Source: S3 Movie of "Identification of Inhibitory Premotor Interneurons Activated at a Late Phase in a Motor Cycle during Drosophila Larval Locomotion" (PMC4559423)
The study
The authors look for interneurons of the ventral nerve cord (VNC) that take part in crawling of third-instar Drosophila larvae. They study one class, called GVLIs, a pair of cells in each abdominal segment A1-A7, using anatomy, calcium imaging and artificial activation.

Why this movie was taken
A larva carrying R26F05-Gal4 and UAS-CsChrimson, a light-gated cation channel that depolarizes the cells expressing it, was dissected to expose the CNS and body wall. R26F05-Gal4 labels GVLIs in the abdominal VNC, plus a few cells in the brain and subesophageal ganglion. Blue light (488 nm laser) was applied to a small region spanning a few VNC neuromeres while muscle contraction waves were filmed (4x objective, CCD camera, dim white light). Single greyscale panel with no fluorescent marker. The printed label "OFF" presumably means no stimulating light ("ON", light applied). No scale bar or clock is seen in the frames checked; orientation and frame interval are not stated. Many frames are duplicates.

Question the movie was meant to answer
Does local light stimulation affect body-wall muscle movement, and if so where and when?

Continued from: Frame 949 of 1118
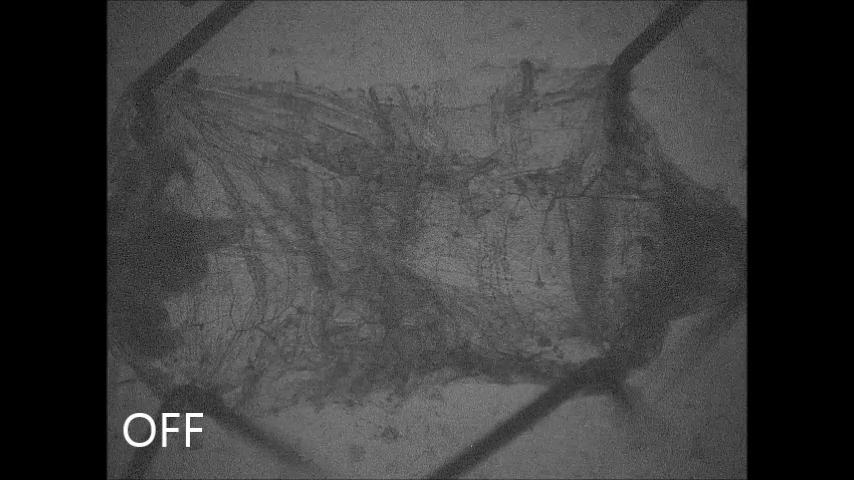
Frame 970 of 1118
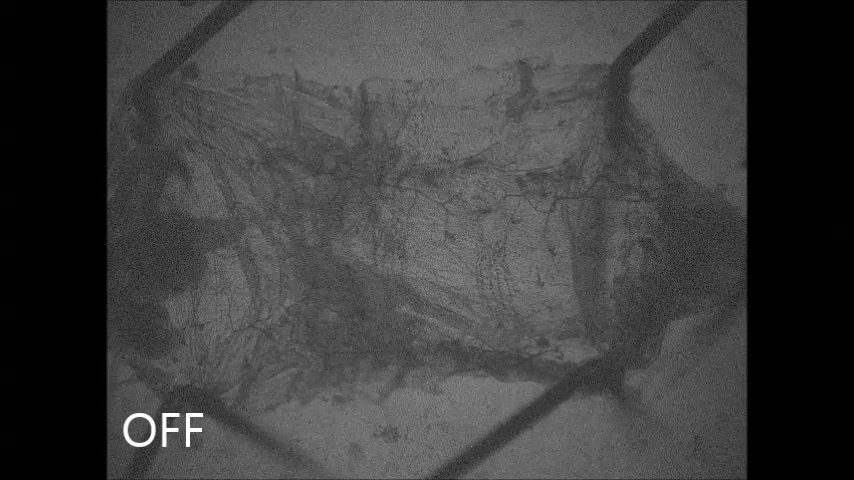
The third wave pushes on through the middle segments without light and keeps its compact form, so motor bursts are probably still being handed from neuromere to neuromere. The dense zone's rear edge moves headward throughout with no clear pause. A second dotted denticle belt emerges from it late in the interval, while the belt already exposed stays almost still. The segment between them is thus re-lengthening, its bursts probably over. Ahead, the dark bands that were separate merge into the dense zone as the pale wall between them closes, so the next muscles are shortening in turn.

This is where the second wave behaved differently: up to the middle it had kept pace with this one, then it slowed, stood still at this place, and opened up in steps timed to the laser, with no compact zone forming ahead. Recovered handover without imposed GVLI drive strengthens the case that stimulation cut motor bursts short or weakened them, rather than tissue damage or wall tension stopping that wave. The stall itself is still a single event. The segments nearest the head are still pale and open, so completion is not yet shown.

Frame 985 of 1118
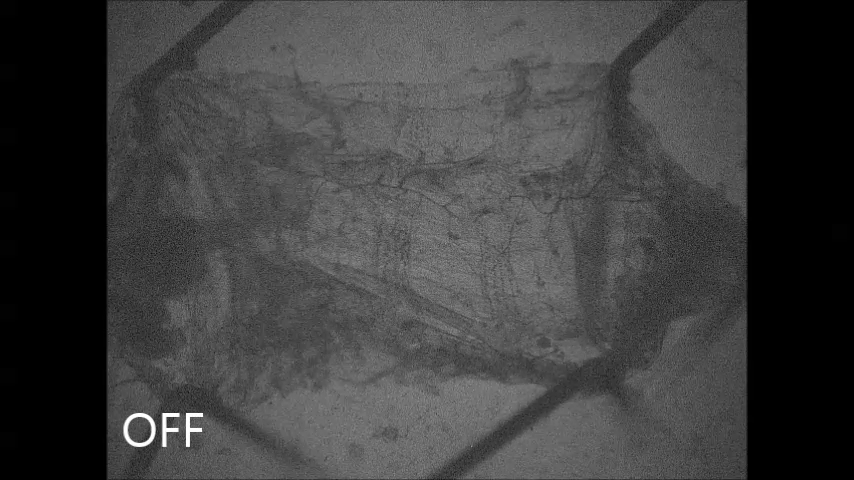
The third wave reaches the head-end segments without light, and their muscles are now taking their turn. The dense zone advances steadily until it meets the putative VNC tip, while the pale segments flanking that tip, still open at the start, are squeezed into narrow strips and their separate dark bands merge into the zone. These segments stayed open throughout the lit wave. Motor neurons serving them have thus probably fired strongly this time, although some narrowing could be pushing by the contracted neighbours.

Behind the front, pale wall keeps widening while the exposed denticle belts hardly move, and a branched strand, probably trachea or nerve, is uncovered and straightened as its segment lengthens. Motor bursts there have probably ended on time under the circuit's own control.

Handover has therefore crossed the region where the second wave faded. This supports a reversible effect of stimulation, probably GVLI-driven weakening or early termination of motor bursts, over lasting damage. With one lit wave, chance failure cannot be excluded, and the last head-end strips are not yet fully closed.

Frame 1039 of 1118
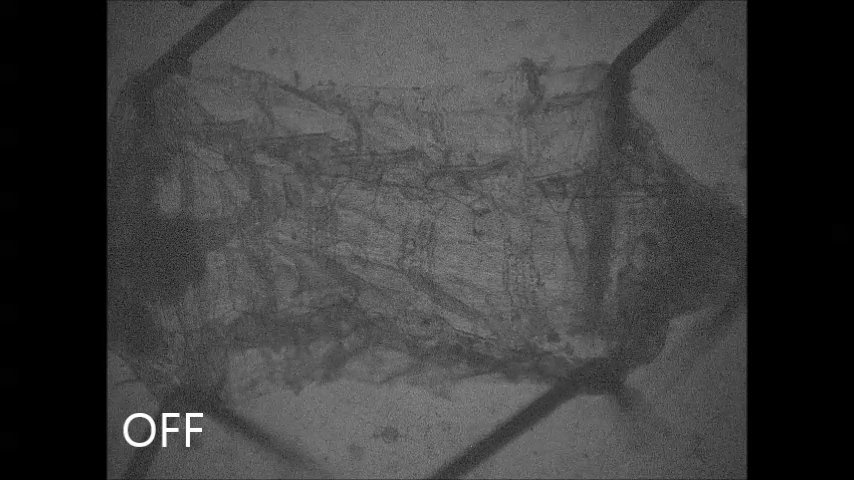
The third wave completes at the head end without light, and the body wall then relaxes, as after the first wave. The pale strips flanking the putative VNC tip first close almost entirely, so the last head-end muscles probably shorten in turn. While that happens the dense zone loosens from behind. The head-end segments then reopen, fastest just after the peak, as pale wall separated by dark bands, and slack oblique creases return. The most anterior motor bursts have thus probably ended with no active neighbour left to hold tension.

This supplies the completion missing from the lit wave, which faded in the middle with these segments open. Full waves before and after it make damage or fatigue unlikely and favour reversible GVLI-driven weakening or early ending of motor bursts. One lit trial still cannot exclude chance failure.

The denticle belts now drift steadily tailward and the tail-end gap narrows slightly; this may be recoil, or the first pull of a fourth wave.

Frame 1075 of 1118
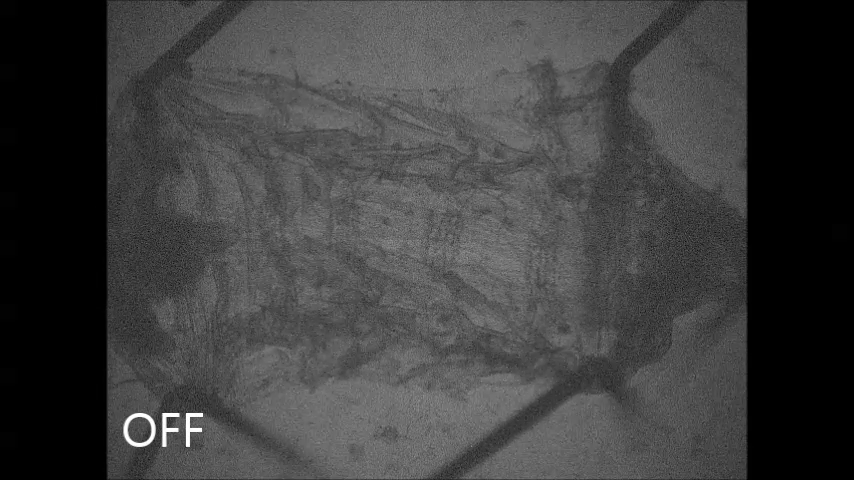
The motor circuit is probably starting a fourth wave from the tail, still without light. The denticle belts keep moving tailward at a nearly steady pace; simple recoil should have slowed, so renewed motor neuron firing in the tail neuromeres is the better reading of the drift left open last time. The tail-most belt closes on the dark fold of tail wall, and the pale wall beyond that fold narrows and darkens, as expected if muscles there are shortening and thickening. The middle belts travel together with only slight narrowing, so their segment is mostly being towed. Toward the head, dark bands spread, more of the putative VNC tip is exposed, and folds straighten as relaxed muscle is stretched.

This restart follows the completed wave almost directly, as the second followed the first, whereas a quiet spell followed the lit wave. The quiet spell need not be an effect of light: in the companion recording from this experiment, a completed unlit wave is also followed by more than a hundred frames of stillness. The interval before the next tail contraction is evidently variable without GVLI stimulation.

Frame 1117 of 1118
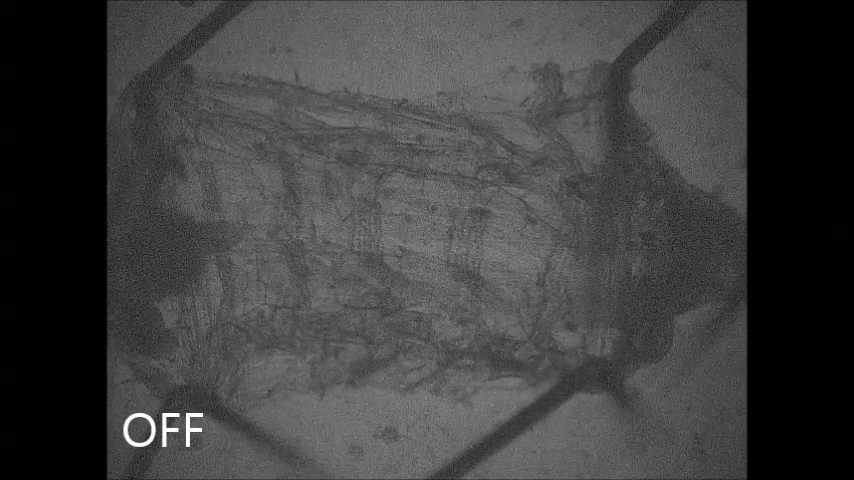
The fourth undriven wave is still building in the tail segments when the recording ends. The tail-most denticle belt closes further on the dark fold of tail wall until the pale gap between them is almost gone, so motor neurons in the last neuromeres are probably still firing. The two middle belts keep moving tailward at nearly constant spacing, so their segment is being towed. Toward the head, the dark bands and putative VNC tip shift the same way and the wall draws out into lengthwise folds, as relaxed muscle is stretched. No belt reverses, so handover to the next segment is not seen.

The belts slow to about half their pace, as in the earlier build-ups, but they now lie well beyond where they rested in the quiet spell after light, so active pull remains the better reading than recoil. Across the movie, two full waves run without light, while the lit one stalls in the middle segments and loosens in step with laser flashes. That fits local GVLI activation reversibly weakening or shortening motor bursts, perhaps by inhibiting motor neurons. With one lit wave and no recording of neuronal activity, heating or direct light effects and the exact synaptic route remain open.

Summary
Segmental motor circuits in the exposed VNC drive body-wall muscles through peripheral nerves, so shortening passes from segment to segment while the segments behind re-lengthen. The first wave runs without light from the sparse, probably tail, end and closes at the putative head end near frame 143; the wall has relaxed by 187. A second wave builds at the tail from about 200 and starts passing forward just before 412, as the OFF label disappears. Light comes as laser flashes on the putative VNC about every 31 frames, from about 413 to 665. The front still moves into the middle segments, slows from about 480, makes one last advance and stalls at about 512. The contracted zone then lengthens after flashes near 540 and 572 and dies out by 664, while head-end segments stay open. Light-off brings no renewed wave; the wall settles until about 715 and lies still until about 748. A third wave then builds at the tail, leaves it by 913, crosses the middle at 949–970, closes at the head end near 1000 and has relaxed by 1039. A fourth is building at the tail when recording ends. Motor bursts are inferred from muscle shape; head and tail are assigned tentatively.

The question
Probably yes: local light affects muscle movement, in the middle and head-end segments. Up to the middle the lit wave keeps pace with the unlit third wave; it then stalls where both unlit waves pass without stopping (first, about frame 70; third, about 951), and never compacts the head-end segments. Loosening is timed to flashes: head-side bands and tail-side belts move apart with the flashes near 540 and 572, more strongly than in any unlit stretch measured the same way, and the zone partly re-shortens between them. This is hard to explain by chance fading. Tail segments still hand contraction forward under light (451–502). Full waves before and after exclude a lasting loss of function. The companion recording repeats the stall in the middle under light, but there the stalled muscles stay bunched well past light-off, so arrest is reproduced and rapid relaxation is not. The slit lies about one cord-width headward of the VNC tip; which neuromeres it covers, and which muscles they serve, cannot be mapped. GVLI-driven weakening or early ending of motor bursts fits. Neither dissected recording includes a control without the driver, and other R26F05 cells, heating or direct light effects remain open.

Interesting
1. The stalled zone seems to relax with single flashes and recover between them (509–600). If so, motor drive persists upstream and is repeatedly cut, until it fails. Moderately sure of the timing, less of the cause; vary the flash interval, and repeat in larvae without the driver.

2. Tail build-up is slow and variable (roughly 200 frames before the second wave, 120 before the third), while an unlit wave then crosses the whole wall in about 110 frames. Launching may be gated separately from propagation. Restart intervals also vary without light: the companion recording shows a long quiet spell after a completed wave, so the quiet after the lit wave (715–748) is not evidence of a GVLI effect. Moderately sure; calcium imaging of motor neurons with the muscles removed would separate neural delay from mechanical load.

3. Relaxed segments ahead of the front are drawn taut, and go slack with oblique creases once the pull ends (286; 664). Stretch might inform the circuit through proprioceptors. The stretch is clear, the signalling a guess; silence the proprioceptors and measure wave timing.

